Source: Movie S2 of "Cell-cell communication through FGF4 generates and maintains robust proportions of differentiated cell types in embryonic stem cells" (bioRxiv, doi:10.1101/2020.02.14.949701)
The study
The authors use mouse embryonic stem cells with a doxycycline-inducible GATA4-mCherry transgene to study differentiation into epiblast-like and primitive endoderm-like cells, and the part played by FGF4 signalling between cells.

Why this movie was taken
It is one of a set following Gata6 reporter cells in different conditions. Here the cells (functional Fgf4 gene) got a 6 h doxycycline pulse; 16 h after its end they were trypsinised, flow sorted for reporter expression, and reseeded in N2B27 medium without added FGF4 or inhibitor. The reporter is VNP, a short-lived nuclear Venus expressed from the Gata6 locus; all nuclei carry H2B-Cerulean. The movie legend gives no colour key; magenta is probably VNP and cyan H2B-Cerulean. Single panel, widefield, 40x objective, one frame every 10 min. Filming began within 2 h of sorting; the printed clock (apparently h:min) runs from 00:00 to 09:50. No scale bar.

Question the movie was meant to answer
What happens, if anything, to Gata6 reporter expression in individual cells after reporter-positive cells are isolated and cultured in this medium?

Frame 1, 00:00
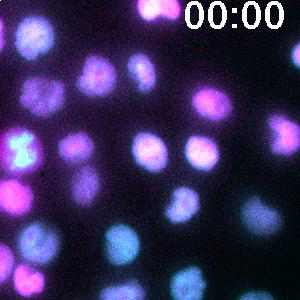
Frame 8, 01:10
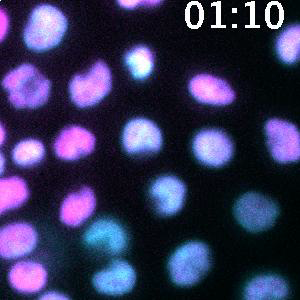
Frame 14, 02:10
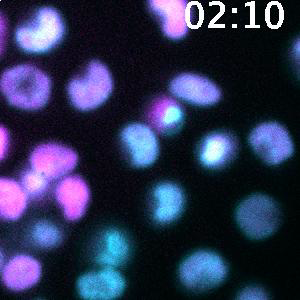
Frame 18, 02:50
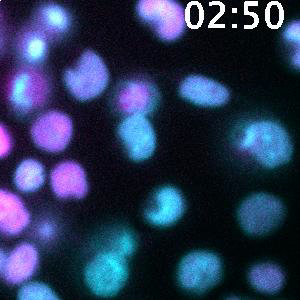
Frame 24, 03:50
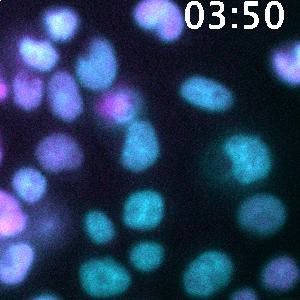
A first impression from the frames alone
Near-general dip in Gata6 reporter, then staggered recovery one cell at a time. Initially strong cells lose VNP over about four hours, including non-dividing ones with steady H2B. Recovery then starts in single cells hours apart (about 03:00, 05:00, 05:20, by 07:10) while others stay low. A medium-wide return of signal should lift many cells together; scattered onsets suggest cell-specific thresholds or very local ligand. One possible sequence is that cells which first lose Gata6 begin making FGF4 and rescue those with residual Gata6. The source of the signal is not visible, and the first recovering cell appears isolated at the field edge, so its neighbours are unknown.

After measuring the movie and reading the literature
Gata6 reporter dips, then returns in some cells
After sorting, all 13 stem cells that could be tracked lost Gata6 reporter signal, and about five lineages later brightened at different times, a dip and partial return that the source paper already reports, plots and links to FGF4 signalling.

What cannot be decided comes first. Movie S2 shows neither FGF4 nor ERK activity, and there is no second N2B27 movie, so neither the source of the recovery signal nor repeatability of onset times can be tested here. One check, whether recovering cells sit near reporter-low cells, was split 2 of 4.

The dip is solid. All 13 nuclei tracked from 01:20 to 04:00 lost VNP, 10 of them by more than a quarter, while H2B stayed level. The fraction of clearly positive nuclei fell from 0.83 to 0.21 and returned to 0.45. With the MEK inhibitor the fall was the same (10 of 13) and none of 34 tracked nuclei recovered. With FGF4, 2 of 8 fell as much and the population stayed bright; in unsorted cells 3 of 9 fell.

The staggered recovery holds only in part. Five lineages brighten. The right-edge cell starts at about 03:20-03:50 but is cut by the border and blurred at its minimum. A left cell and a daughter of the top cell turn up together at 04:50-05:10. Two lower-left cells jump within one or two frames near 06:10-06:30, where focus or overlap may contribute. The spread is about 1-1.5 h for the firmer three and 2.5-3 h with the last two. Part of the 07:10 group appears to be daughters of earlier recoverers. An automatic rule found only 2 of 13 rises, one of them a swap, and rises of that size also occur in S1 and S3. These onset times are therefore soft.

The proposed chain, in which cells losing Gata6 make FGF4 and rescue others, is the paper's own account: Fgf4 mRNA returns in a subset at 6 h, Gata6 and VNP in another at 10 h, and sorted Fgf4-mutant cells are low at 10 h. Short signalling range is shown in Figure 2, in unsorted cultures. Scattered onsets do not by themselves prove local ligand, since thresholds would scatter them too. Residual Gata6 may be permissive: 0 of 10 nuclei below 60 at 04:30 later passed 100, but only 3 were followed to the end, and most brighter cells did not rise either.

Nothing in the main result is new. The text reports global downregulation before heterogeneous patterns, and Figure 5C plots the traces; the published version repeats it. Asynchronous commitment is known in blastocysts. What remains is a small, untested question about onset against nadir level.

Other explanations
1. Bleaching, focus or display artefact: for the whole effect about 5% (H2B ratio 0.96; S3 does not dip as a population). For individual onset times about 40% (A edge-cut, D/E abrupt).
2. Medium-wide FGF4 with cell-specific thresholds: scattered onsets cannot exclude it. Against, Fig 2E shows little effect of medium volume and Fig 2H a range of 14.4 um plateau plus 11 um half-decay, though not in sorted cells. About 20%.
3. Trypsin/sorting stress independent of FGF4: against, S3 and the mutant cells of Fig S11. About 5%.
4. Ordinary fluctuation: rises of 50 or more also occur in S1 (2 of 11) and S3 (3 of 20), so single-cell rises as such are not specific to recovery. About 15% for some onsets.
5. Daughters of earlier recoverers counted as new onsets: likely for part of the 07:10 group.
6. Cell-cycle timing: A divides during its rise, B after its rise starts, C before; no consistent order, n = 3.

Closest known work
Nearest: PMC8602943 (opened by passages), the published version, Raina et al. 2021: same dip, same heterogeneous re-emergence, same Fgf4-then-Gata6 sequence, same single-cell traces. Left as new: only per-lineage onset times and their relation to the nadir, which this movie does not establish.
PMC5120222 (opened by passages), Saiz 2016: asynchronous Epi/PrE commitment under FGF-MAPK in blastocysts; fixed embryos, not sorted ESCs.
PMC7513828 (opened by passages), Saiz 2020: lineage ablation shifts the fate of progenitors, FGF4 as feedback; embryos, no transient dip described in the passages read.
PMC9417417 (abstract opening only): cell cycle and PrE priming.
Stanoev et al. 2021, cited in a check as predicting the transient, was not found and not read.

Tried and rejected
Bleaching: rejected. Repeated frames: none. Strictly one-by-one recovery: not upheld. Low neighbours near recoverers: 2 of 4 yes, 2 of 4 no. Automatic recovery detection: only 2 of 13, one a swap, and not specific to S2, so onsets rest on hand-joined tracks. Tracks after about f35 in the left cluster are unreliable. My first wording 'no dip with FGF4' was too strong per cell: 5 of 8 S3 tracks fell at all, 2 of 8 by more than 25%.

